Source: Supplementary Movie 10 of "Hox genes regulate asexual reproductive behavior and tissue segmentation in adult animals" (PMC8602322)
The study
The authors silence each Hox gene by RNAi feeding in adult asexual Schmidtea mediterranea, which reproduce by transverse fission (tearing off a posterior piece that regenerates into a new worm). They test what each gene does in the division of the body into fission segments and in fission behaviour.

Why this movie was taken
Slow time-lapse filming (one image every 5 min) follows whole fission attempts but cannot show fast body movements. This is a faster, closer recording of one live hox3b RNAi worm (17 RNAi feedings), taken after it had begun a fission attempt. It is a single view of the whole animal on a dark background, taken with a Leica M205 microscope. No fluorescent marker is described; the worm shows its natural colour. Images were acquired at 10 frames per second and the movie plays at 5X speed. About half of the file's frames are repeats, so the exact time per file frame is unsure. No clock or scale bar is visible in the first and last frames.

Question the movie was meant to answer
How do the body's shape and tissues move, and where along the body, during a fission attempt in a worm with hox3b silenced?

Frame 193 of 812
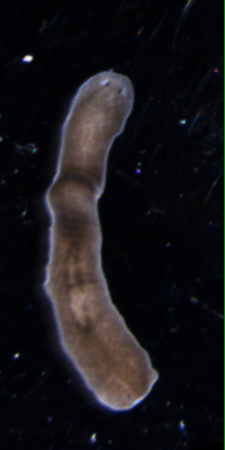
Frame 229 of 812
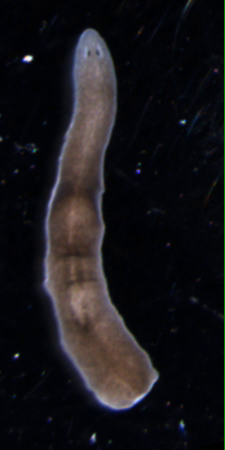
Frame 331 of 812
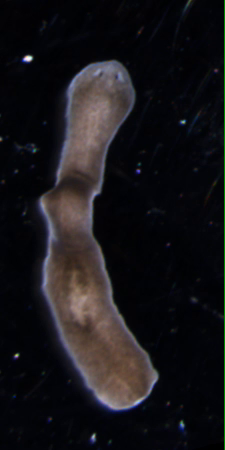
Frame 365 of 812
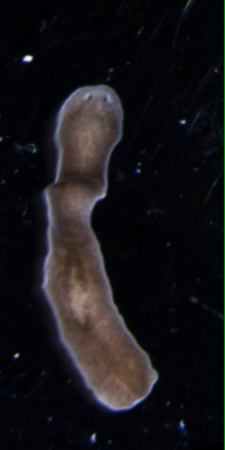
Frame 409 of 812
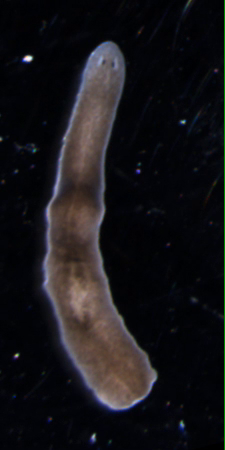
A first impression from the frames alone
The full movement cycle seems to be two strokes long: trunk shapes repeat every second stroke. Seen: frames about 300 apart are near copies, while successive strokes differ. Frames 186, 487 and 787 share an outer indentation behind an arc fold. Frames 193, 499 and 797 share an even waist below an arc fold. Frames 255 and 579 share a smooth dark trunk with a crease against the pharynx. Frames 371 and 672 share an inner waist below a wide overhang. Frame 811 resembles frame 510. Strokes 2, 4 and 6 form an early outer S, whereas strokes 3 and 5 form a smooth trunk and then a late inner waist. Retraction onsets in my notes (99, 239, 419, 565, 727) are 140, 180, 146 and 162 frames apart, so even strokes are shorter than odd ones. The earlier notes reported only that the indentation changes side. Inference: the head may run two strokes per trunk cycle, either because two muscle rhythms are locked 2:1 or because each stroke's end shape sets up the next. Only about two and a half double cycles are present, in one worm, and file timing is uneven because of repeated frames.

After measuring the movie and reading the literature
Trunk repeats once per two head strokes
In one flatworm stalled in an attempt to tear itself in two, the head pushed out and drew back about every 16 seconds, but the trunk behind it repeated its folding pattern only about every 31 seconds, once per two head strokes.

What could not be tested comes first. There is no fast control film, no longer recording and no record of muscle or nerve activity. The claim rests on one hox3b-silenced worm and five strokes, with one consistent double cycle in a second worm. Neither a role for hox3 nor generality is shown.

The worm, anchored by its tail and stalled in the first phase of fission, thrusts its head forward and draws it back. Matching the movie to the paper's time-stamped stills gives about 15.7 s per stroke. Head outlines are about as alike one stroke apart as two. The trunk is different: dissimilarity barely dips after one stroke (0.87 of maximum) and falls to 0.63 after two, about 31 s. All three pairs of strokes two apart are closer than all four neighbouring pairs, and only 4 of 120 stroke orders do as well. When each frame in strokes 1-5 is matched to another stroke, the trunk picks same-parity strokes 293 times and opposite ones 64 times; the head picks 115 and 216.

What alternates is the side of the bend, and when and how deeply the trunk smooths. In the 6 s after extension, fold contrast falls to 3.8 and 3.7 on strokes 2 and 4 but stays at 7.3, 10.8 and 8.3 on strokes 1, 3 and 5. The odd strokes smooth later and less, as the buckle is released. A crease appears on every stroke and is stronger near the pharynx on even ones, though stroke 1 is close. So a clean loss of every second wave is not shown.

Other evidence counts against a perfect two-stroke cycle. The opening fragment best matches the adjacent stroke 1, not the predicted strokes, and strokes 1 and 5 differ through drift. Projected area and the whole outline do not discriminate.

In the hox3a+hox3b worm, front trunk folds are low at the first and third head extensions and high at the second (8.4, 22.8, 8.0); rear folds lag at the third. Its buckle stays on one side, so side switching is not the whole cause.

The source prints this movie as stills in Supplementary Fig. 7d, where images 30 s apart look alike, but describes only stalling and front-to-back peristalsis. I infer that each stroke leaves the trunk in a state that shapes the next; two rhythms locked 2:1 would look similar. Integer coupling is known in other animals (abstract only). I found no statement of it for planarian fission, but the two earlier fission papers cited by the source were not read.

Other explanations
1. Two separate rhythm generators locked 2:1. For: two periods, about 15.7 s and 31 s. Against: a crease on every stroke. About 0.25.
2. Passive buckling that flips side each stroke. For: bend side alternates. Against as a full account: unsigned bend and early fold contrast also alternate; in Movie 9 the buckle stays on one side. About 0.2; may be part of the carry-over.
3. Chance order of variable strokes. Against: 4 of 120 orders, 293 against 64 matches (neighbouring frames are not independent, so this is not a p-value). About 0.05 for this worm.
4. Repeats, splice or loop: excluded.
5. Effect of hox3 silencing: untestable without a fast control film.

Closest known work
Nearest opened: PMC8602322, the source; same worm and stills, peristalsis named, no alternation stated. Left as new: the head/trunk 2:1 measurement. PMC6894859 (opened, passages): S. mediterranea peristalsis 0.26 Hz and scrunching 0.40 Hz as body-length oscillations; here the head runs at about 0.064 Hz in an anchored worm, and no stroke-to-stroke alternation appears in the passages read. PMC7889077 (abstract opening only): integer coupling of fast and slow crab stomach rhythms; same general kind, another animal, neural recordings. PMC4829418 (abstract opening only): wave propagation circuit in Drosophila larvae. The earlier fission papers cited by the source (refs 1 and 2) were not found by my searches and not opened, so prior description there is not excluded.

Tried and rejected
My first wording, that the trunk is cleared only on strokes 2 and 4, is withdrawn: a fixed window hid the later smoothing on odd strokes. A sharp stopping row for the crease is withdrawn: the ridge measure is graded. Loop or splice rejected. Pure mirror switching rejected as sufficient. Head alternation rejected for shape. Area and whole outline do not discriminate. One script returned no output and was rerun.

